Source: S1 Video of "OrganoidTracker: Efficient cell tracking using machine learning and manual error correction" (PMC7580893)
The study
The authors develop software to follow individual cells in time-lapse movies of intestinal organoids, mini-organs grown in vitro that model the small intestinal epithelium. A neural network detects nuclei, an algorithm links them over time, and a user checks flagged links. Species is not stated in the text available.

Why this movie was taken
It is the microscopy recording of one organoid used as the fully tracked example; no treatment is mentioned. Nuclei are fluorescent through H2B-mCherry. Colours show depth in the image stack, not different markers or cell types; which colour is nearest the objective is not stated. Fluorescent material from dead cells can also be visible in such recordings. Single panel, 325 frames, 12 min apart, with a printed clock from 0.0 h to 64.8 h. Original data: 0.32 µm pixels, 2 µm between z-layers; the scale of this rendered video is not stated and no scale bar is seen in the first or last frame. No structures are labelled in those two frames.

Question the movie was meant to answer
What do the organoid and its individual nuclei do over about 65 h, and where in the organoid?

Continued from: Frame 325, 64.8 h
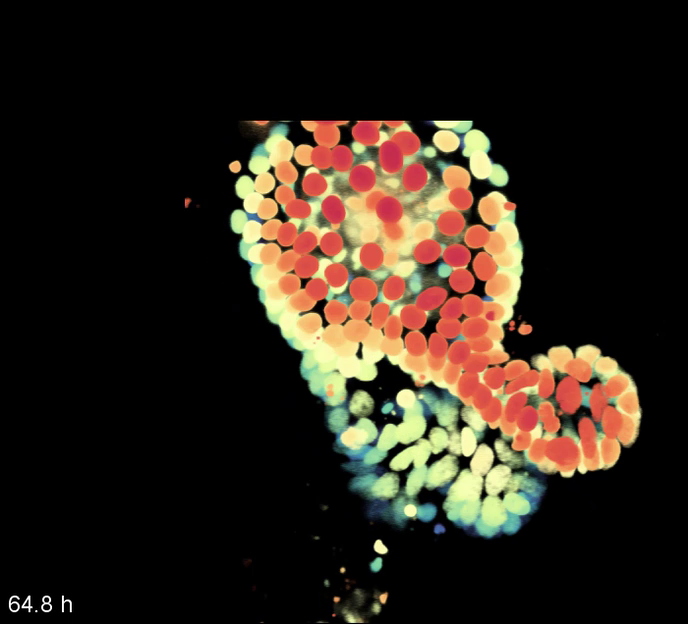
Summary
An intestinal organoid is a closed epithelium around a lumen. In other work, crypts supply cells and villus-like regions lose them. At 0.0 h two lobes joined at a concave bridge. Both lengthened by 22.4 h while bridge nuclei thinned, and by 37.4 h they overlapped at different depths. The initially smaller lobe became the shallow, later stalked bud; the initially larger lobe became the deep bud.

Rings, clumps and bars of H2B-mCherry chromatin, several followed into two separate bodies, show mitosis in both lobes. Divisions came in rounds about 15 h apart. By 61.6 h the shallow bud had a slender stalk and a head of tall nuclei around a clearer centre, while the deep bud was broad and probably splitting in two. Body nuclei remained larger, smoother and more widely spaced, and they were still rearranging at 64.8 h. Some cells were shed into the lumen and fragmented there; others left basally.

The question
The movie answers most of it. At tissue scale, two lobes (0.0 and 22.4 h) become overlapping buds (37.4 h), then a rounded body with one stalked and one deep bud (61.6 and 64.8 h). Cells are born in the lobes and buds: clear separations occur in the smaller lobe at 5.4–6.0, 19.8–20.2 and 22.6–22.8 h and in its bud at 37.6–38.4 h. The authors' tracked reconstruction agrees, marking divisions only in lobes and buds on its visible face. Cells about to divide peak there near 5, 20, 34 and 48–52 h, about one cell cycle apart. Its marked cells each found clones, the largest of about ten visible cells, some spreading along the buds toward the body. Cells are lost into the lumen at the bridge (11.8–12.6 and 17.0–17.4 h) and at the neck (52.0–53.4 h), and basally at the bridge (by 3.6 h; 22.4–22.8 h), the convex back (22.0–22.8 h) and the body's flanks (56.2–58.8 h). Cropping, repositioning and overlap prevent full counts, and H2B-mCherry cannot identify cell types.

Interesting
1. Some dying cells probably leave basally. At 22.4 h a swollen, creased body lies outside the convex back, then becomes lobed; a flank nucleus detaches and is lobed by 57.0 h. Other cells of the same organoid go into the lumen, so this could mean altered extrusion polarity or crowding. I am moderately sure of the exit, less of its cause. Membrane and caspase reporters with a basement-membrane label would test it.

2. At 64.6 h, stalk and head nuclei are about a third as bright as body nuclei at similar depth. Repeated division might dilute H2B-mCherry, but reporter expression or display could differ. Confidence is low, because it rests on one frame. Raw intensities compared with tracked division number, plus pulse-labelled H2B, would test it.

3. One neck nucleus stays elongated from about 25 to 51.8 h, clear at 37.4 h, then swells, sinks and fragments without dividing. It could reflect sustained squeezing of its cell or a distinct cell type. I am fairly sure of the shape, unsure of the cause. Membrane and myosin reporters, with local laser cuts or myosin inhibition, would separate these.

